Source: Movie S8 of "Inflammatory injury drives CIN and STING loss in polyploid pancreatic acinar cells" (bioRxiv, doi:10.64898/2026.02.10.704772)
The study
The authors use mouse organoids and tissue to study how polyploid cells, including cells with two nuclei, behave in secretory glands during repair and remodelling. Most of the work is on pancreatic acinar cells; this movie is from the mammary gland part.

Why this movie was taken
It follows luminal cells in a lactating mouse mammary gland-derived organoid (mMDO) at day 16 of culture. The organoids were first given pregnancy and lactation hormones, which induce polyploid cells; the text says they were imaged after hormone withdrawal, to mimic involution after lactation. Cells are from H2B-mCherry/mG double reporter mice: magenta is histone H2B (nuclei, chromatin), cyan is membrane-targeted GFP (plasma membranes). The caption calls the cell of interest binucleated; no box marks it, but it is probably the one in the centre. Single panel, maximum intensity projection of a confocal stack (z-step 2 µm). One frame every 10 min; the printed clock (read as h:min) runs from 00:00 to 04:50. Scale bar 10 µm.

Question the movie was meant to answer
What does a binucleated mammary cell do over these hours, and what happens to its chromatin?

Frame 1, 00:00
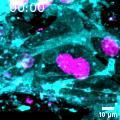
Luminal cells line the milk-producing alveoli of the mammary gland. Under pregnancy and lactation hormones, some replicate their DNA but fail to complete cytokinesis, leaving two nuclei in one cytoplasm; the extra genome copies probably support milk synthesis. When the hormones fall, the gland involutes: many secretory cells die and the epithelium is remodelled. Hormone withdrawal mimics that here, and the experiment asks whether a binucleated cell persists, dies or re-enters mitosis, and how its chromatin is then divided. H2B-mCherry reports chromatin, and membrane GFP reports cell borders and any later cleavage furrow.

At the start, the central cell looks to be in interphase. Its chromatin fills two broad, smooth-edged lobes that touch or overlap, with no separate condensed chromosomes, although the saturated H2B signal could hide early condensation. No membrane runs between the lobes, which fits two nuclei sharing one cytoplasm; in a projection, a single deeply notched nucleus would look similar. Together they span roughly 30 µm, and their H2B signal is larger and stronger than that of the neighbouring nucleus, about 15 µm long, consistent with extra DNA but not a measure of ploidy. Membrane-rich, elongated neighbours surround the cell, and small H2B-positive bodies nearby may be remnants of dead cells.

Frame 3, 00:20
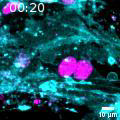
The central cell now shows two nuclei more clearly, and they appear to be still in interphase. They have turned and rounded within the shared cytoplasm, so the single notch has become a cleft on both sides between two discs, each about 15 µm across. This makes the single notched nucleus I left open less likely. Cytoskeletal forces, or early rounding before mitosis, probably reposition them. Their outlines stay smooth with no resolved chromosomes, although saturated H2B signal could hide early condensation. Membrane GFP shows no border between them, so nothing suggests cytokinesis.

The surroundings remodel faster. The neighbouring nucleus shifts by roughly 10 µm in the first 10 min and is out of view by 00:20, which fits a moving cell better than death, since no fragments appear. The dense membrane beside it breaks into patches, and a membrane-bound sphere remains next to a darker gap, perhaps a bleb or vacuole left as the cell retracted.

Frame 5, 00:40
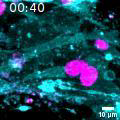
The binucleated cell still appears to be in interphase, and its two nuclei now travel together. Over 20 min both shift by about 5–7 µm toward the gap beside the cell, and the axis joining them tilts by roughly 20°. They never separate, and no membrane GFP border appears between them, so they are probably moved as a unit by the actin and microtubule cytoskeleton or carried along as the whole cell shifts. Both become less round and the cleft stays deep on only one side, which weakens my suggestion of early mitotic rounding. Their outlines remain smooth, though saturated H2B still hides chromatin texture.

A tapered, membrane-labelled sheet is now clearer behind the pair, perhaps this cell's trailing cytoplasm or an overlapping neighbour. A smaller nucleus, about 11 µm long, enters by 00:30 and moves several micrometres closer to the pair by 00:40. It could be the earlier neighbour returning or another cell; either way, the epithelium around the binucleated cell remains mobile.

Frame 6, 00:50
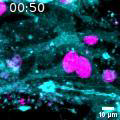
The binucleated cell still appears to be in interphase, with its two nuclei carried and reshaped together. In 10 min both shift by about 5–8 µm away from the membrane-rich band of elongated neighbours instead of continuing toward the gap, so the cell is probably being jostled rather than migrating steadily. Both nuclei change from rounder profiles to ovals of roughly 18 by 12 µm, lying side by side with their contact faces flattened. Cytoskeletal squeezing could do this, as could rotation seen in projection. No chromosomes or intervening membrane border are resolved.

The smaller nucleus moves about 10 µm, drawing closer to the pair, and looks flatter, so its cell is moving or being deformed too. A round H2B-positive body with mixed membrane signal, about 11 µm across, now sits where an H2B-negative membrane ring lay. Histone cannot plausibly fill a bleb this fast, so a loose rounded or dying cell has probably drifted into the imaged depth.

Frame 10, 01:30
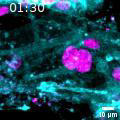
The binucleated cell most likely remains in interphase, with its two nuclei side by side. Their H2B signal looks mottled from about 01:00 and coarser by 01:30, which could suggest early condensation, since two nuclei in one cytoplasm share mitotic kinases such as CDK1–cyclin B. Other signs point the other way. The mottling appears as the saturated share of the H2B signal falls from about 30% to 15%, while its fine-scale contrast hardly changes, and the neighbouring nucleus turns grainier too, so interphase texture is probably being exposed. The brightest clumps are membrane GFP puncta overlapping the nuclei in projection. The pair's projected area also rises by roughly 10% instead of shrinking as compaction would predict. No individual chromosomes are resolved, and the two masses remain distinguishable.

The nuclei also become rounder and more level as the farther one moves about 5 µm, while the pair stays close together. No membrane border separates them. Cytoskeletal forces within the cell could do this, but so could continued jostling.

The rounded H2B-positive body moves roughly 8 µm away from the pair, revealing an H2B-negative membrane sphere again. This supports separate, overlapping structures rather than histone filling a bleb.

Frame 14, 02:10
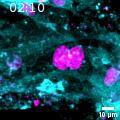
The binucleated cell has not visibly entered prometaphase; it still holds two chromatin masses, close together but distinct. They overlap into what looks like one rounded mass around 01:40–01:50, then lie side by side again with opposing clefts by 02:10. This fits nuclei rotating across each other in the projection rather than fusing. Their H2B texture stays coarse without becoming coarser, and the brightest spots are membrane GFP puncta overlapping the nuclei in projection. The chromatin neither shrinks nor resolves into chromosomes, so ordinary interphase texture remains the simplest reading, although slow condensation in late G2 cannot be excluded.

The pair drifts about 7 µm while the small nucleus moves away and is gone from beside it by 02:10. Another nucleus arrives, covering roughly 15 µm in the last 10 min. A long membrane-rich process nearby holds steady until 01:50, then shortens by about 35 µm in 20 min, probably because its tip detached and actomyosin pulled it in.

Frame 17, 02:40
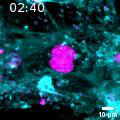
The two nuclei turn together by about 90° within the binucleated cell while remaining in contact, so they are being moved as a unit. Side by side at 02:10, they lie obliquely by 02:20–02:30 and end-on to their old axis by 02:40; roughly half the turn comes in the last 10 min, with a shift of about 4 µm. Dynein pulling on microtubules at the nuclear envelopes is a plausible driver, since it rotates nuclei in other cultured cells, but the whole cell may be turning.

By 02:40 the chromatin looks more compact, with shallower clefts and less obvious mottling. Greater overlap in the projection could explain this, so it is not evidence of fusion or further condensation. No chromosomes or metaphase plate are resolved, and no membrane separates the nuclei.

The nearby retracting process draws into a compact body with a thin tail, mostly by 02:20, consistent with continued contraction. The neighbouring nucleus moves about 15 µm and partly leaves view.

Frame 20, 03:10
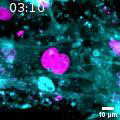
The binucleated cell now swings its two nuclei back, still as a unit. The pair first shifts about 5 µm away from the vesicle-filled gap without turning; its axis then returns by roughly 60°, most of it between 02:50 and 03:00, to about the oblique angle it held at 02:20–02:30. The nuclei are therefore rocking rather than rotating steadily, as opposing microtubule and actin forces, or rocking of the whole cell, could produce. They are rounded lobes again, with a deep cleft on one side, so the compact shape at 02:40 was overlap rather than fusion.

Their combined projected area falls by about 6% at 03:00 as the H2B signal brightens slightly. Early compaction in late G2 or prophase could do this, but greater overlap would too, and at the start of the movie the signal was just as saturated. Outlines stay smooth, no chromosomes separate, and no membrane runs between the lobes. Small darker spots inside could be nucleoli, but similar ones were present earlier.

The retracted membrane-rich body loses its tail and rounds into an oval with dark inclusions, probably vacuoles. Elsewhere, a neighbour's thin process broadens into a triangular foot, suggesting actin-driven spreading or adhesion.

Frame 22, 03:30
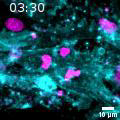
The binucleated cell has entered mitosis and appears to be dividing its chromatin three ways in one tripolar anaphase. By 03:20 the two smooth nuclei of 03:10 have become a single condensed, three-armed H2B mass, so their chromosomes probably share one spindle. By 03:30 three masses lie about 17–24 µm apart, each in a gap between the former arms, where the poles of a tripolar spindle would be. This ordered geometry argues against apoptotic fragmentation, though a fourth mass could be hidden in the projection.

A binucleated cell typically enters mitosis with four centrosomes; here two probably clustered to make three poles. Cultured mammary epithelial lines cluster extra centrosomes poorly, which favours multipolar division (PMC5748979). The masses look unequal, one compact and two elongated, the compact one about two-thirds the projected area of either other, so unequal chromosome shares are possible, but projected area does not measure DNA. A small H2B-positive patch beside the 03:20 mass may have been unaligned chromosomes. No complete membrane border separates the masses yet.

Only 20 min separate smooth nuclei from anaphase, so visible condensation, alignment and segregation were quick.

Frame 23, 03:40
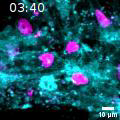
The dividing cell has moved into late anaphase or telophase, with its chromatin still in three sets that are now re-forming as nuclei. Every pair of masses is about 6–8 µm farther apart than at 03:30, at roughly 23–31 µm, so all three sets keep moving outward, as continued elongation of a tripolar spindle would produce. The bar-shaped sets round up and the smallest grows from about 8 to 10–11 µm across, consistent with chromatin decondensing, although changed orientation could contribute. No fourth mass emerges, which strengthens the three-way reading.

Dense membrane GFP now lies between one chromatin set and the other two. This may be an ingressing furrow with folded or newly added membrane, but an overlapping neighbour could look similar. No clear border separates the other two sets, so the number of daughter cells remains open: three mononucleated cells, or one mononucleated and one binucleated.

The same set remains the smallest, about 70–75% of the projected area of each of the others, so unequal chromosome shares stay possible but unproven.

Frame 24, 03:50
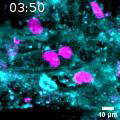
The division is probably finishing as one mononucleated and one binucleated daughter, because two of the three chromatin sets have come back together while the third stays away. The pair's centres close from about 24 to 13 µm in 10 min, leaving only a narrow gap with no clear membrane GFP border, while the third stays roughly 26–31 µm from both. Once a spindle disassembles, nuclei sharing cytoplasm can be drawn together by microtubules and dynein. Two separate daughters moving closer could look similar at this resolution.

All three sets now look more like re-forming nuclei. The isolated one widens from about 13 to 15 µm, consistent with decondensation. One of the pair becomes bilobed, roughly 17 µm long; this could be uneven reassembly around scattered chromosomes, or a hidden fourth set, so my three-way count is less secure.

The dense membrane next to the isolated set has dispersed, so my furrow reading remains unproven.

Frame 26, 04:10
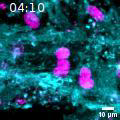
The chromatin sets have stayed intact for 40 min after anaphase and look like re-formed, still growing interphase-like nuclei, which argues against immediate mitotic death. The close pair remains together: its centres stay about 11–13 µm apart while its axis turns by roughly 65°. The two overlap at 04:00, but at 04:10 a narrow waist with slightly weaker H2B signal, down by about a sixth, marks where they meet, so they probably touch rather than fuse. No membrane GFP resolves along that waist, which still favours one binucleated daughter.

The isolated nucleus bends at 04:00, then becomes bilobed and turned by roughly 75°, about 18 µm long. With one of the pair also lobed, bent chromatin plates are a plausible cause, since a tripolar pole collects chromosomes from two arms of the metaphase mass. Hidden additional sets remain possible. The isolated nucleus and the lobed one are now about 22 µm apart, down from 31 µm, with no clear border between them, so completed cytokinesis is unproven.

The nearby vacuolated body flattens into an irregular patch, suggesting spreading or breakdown.

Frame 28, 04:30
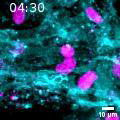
The daughter nuclei are still rebuilding, and the isolated one now looks close to an ordinary interphase nucleus. Its two lobes pass through a kidney shape at 04:20 and become a smooth oval, about 18 by 11 µm, by 04:30. This fits a bent chromatin plate relaxing inside an expanding envelope, although its axis also turns by about 60°, so a changed view could contribute.

The close pair stays together, with centres about 12–13 µm apart, and shifts about 4 µm as a unit. The smaller nucleus stays round, while its partner opens into an L shape. A plate bent by two arms of the tripolar mass could leave this shape, but two overlapping nuclei could mimic it. The waist between the pair stays about 6–7 µm wide with a shallow dip in H2B signal, so overlapping or touching nuclei are likelier than a thin chromatin bridge.

Membrane GFP still shows no border within the pair and no definite one toward the isolated nucleus, so cytokinesis remains unproven. Nearby, a neighbour's nucleus moves roughly 11 µm away, and a dense membrane patch, perhaps a ruffle, appears by 04:20.

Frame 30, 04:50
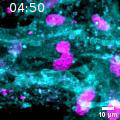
The division now looks more like one mononucleated and one binucleated daughter, because the isolated nucleus moves away while the pair stays together. The isolated nucleus travels about 18 µm in 20 min, raising its distance from the nearer nucleus of the pair from about 21 to nearly 40 µm. This favours independent migration and so separation on that side. Dense membrane GFP now lies between them, but it is continuous with the membrane-rich band of flattened neighbours, so it need not be a border made by this cell; no furrow or abscission was resolved.

As it moves, the isolated nucleus lengthens to about 24 µm and shows two lobes, with a strong membrane GFP process crossing its middle. Its projected area grows by about a third without narrowing, so squeezing alone does not explain it; overlap with a second nucleus, or flattening and continued growth, is likelier.

The pair shifts about 4–5 µm the other way, with centres still about 12 µm apart and no border between them; the L-shaped nucleus fills out toward a bean. Their waist stays several micrometres wide, which again favours touching or overlapping nuclei over a chromatin bridge. The nuclei show no fragmentation 80 min after anaphase, so there is no sign of death yet.

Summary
In the mammary gland, hormones induce luminal cells to become polyploid, and falling hormones trigger remodelling. Here one large cell, probably binucleated, stays alive among mobile neighbours and then divides. From 00:00 to 03:10 its two nuclei touch, overlap and turn as a unit, swinging through about 100° by 02:40 and then about 60° back, probably driven by the cytoskeleton or by whole-cell movement. Chromatin mottling from about 01:00 is most likely interphase texture exposed as H2B saturation falls, because a neighbouring nucleus shows it too. By 03:20 both nuclei have given way to a single three-armed chromosome mass, which fits one shared tripolar spindle, although neither spindle nor centrosomes are labelled. Three chromatin sets separate at 03:30 and move farther apart by 03:40. By 03:50 two come back together to about 12–13 µm between centres and then stay close, while the third remains apart. Nuclei re-form from about 03:40 onward. By 04:50 the isolated nucleus is nearly 40 µm from the nearer member of the pair. The likely products are one binucleated and one mononucleated daughter.

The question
The movie answers partly. The cell re-enters mitosis and shows no death for 80 min after anaphase, whereas in the mouse gland binucleated cells are rapidly cleared by apoptosis within the first 48 h of involution (PMC4844753). Its two chromatin sets pool (03:20) and are redistributed into three (03:30–03:40), as expected for a tripolar division. The number of daughters is less certain. Pairing without a resolved border (03:50–04:50) and later separation from the isolated nucleus (04:50) favour one binucleated and one mononucleated daughter, but no furrow or abscission is resolved, and the dense membrane between them at 04:50 may belong to neighbours. The initial binucleation is inferred from two lobes (clearest at 00:20 and 00:50). Projection could hide a fourth chromatin set or an overlapping nucleus, and H2B area cannot give ploidy or prove unequal shares.

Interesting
1. Two chromatin sets come back together within 10 min (03:40–03:50). Failed cleavage between two poles could thus renew binucleation even as the genome is divided. Incomplete multipolar mitoses yield binucleated daughters in other epithelial cultures (PMC5355243), and many progeny of tripolar mitosis in mammary MCF10A cells are polyploid, attributed to failed cytokinesis (PMC13325660). In one of this study's pancreatic movies, by contrast, the three nuclei stay apart for about an hour. I am moderately confident of the reunion, less of the shared cytoplasm. Full z-stacks with a midbody marker, plus dynein inhibition after anaphase, would test this.

2. Mitosis looks fast for a multipolar division: nuclei are smooth at 03:10 and in anaphase by 03:30, with one condensed frame between. Two pancreatic multipolar divisions of the same study spend two to three such frames before anaphase. Extra centrosomes are generally thought to prolong mitosis, so the spindle checkpoint may have been satisfied quickly here, perhaps despite faulty attachments. Confidence is low, because 10 min sampling is coarse and saturation hides when condensation began. One-minute imaging of tubulin and Mad1 or BubR1 would help, followed by single-nucleus sequencing.

3. Daughter nuclei are lobed or L-shaped (03:50–04:50), perhaps inherited from bent chromosome plates. Confidence is low to moderate, because overlapping nuclei could look the same. Lamin imaging in 3D and longer tracking would test whether the lobes persist.

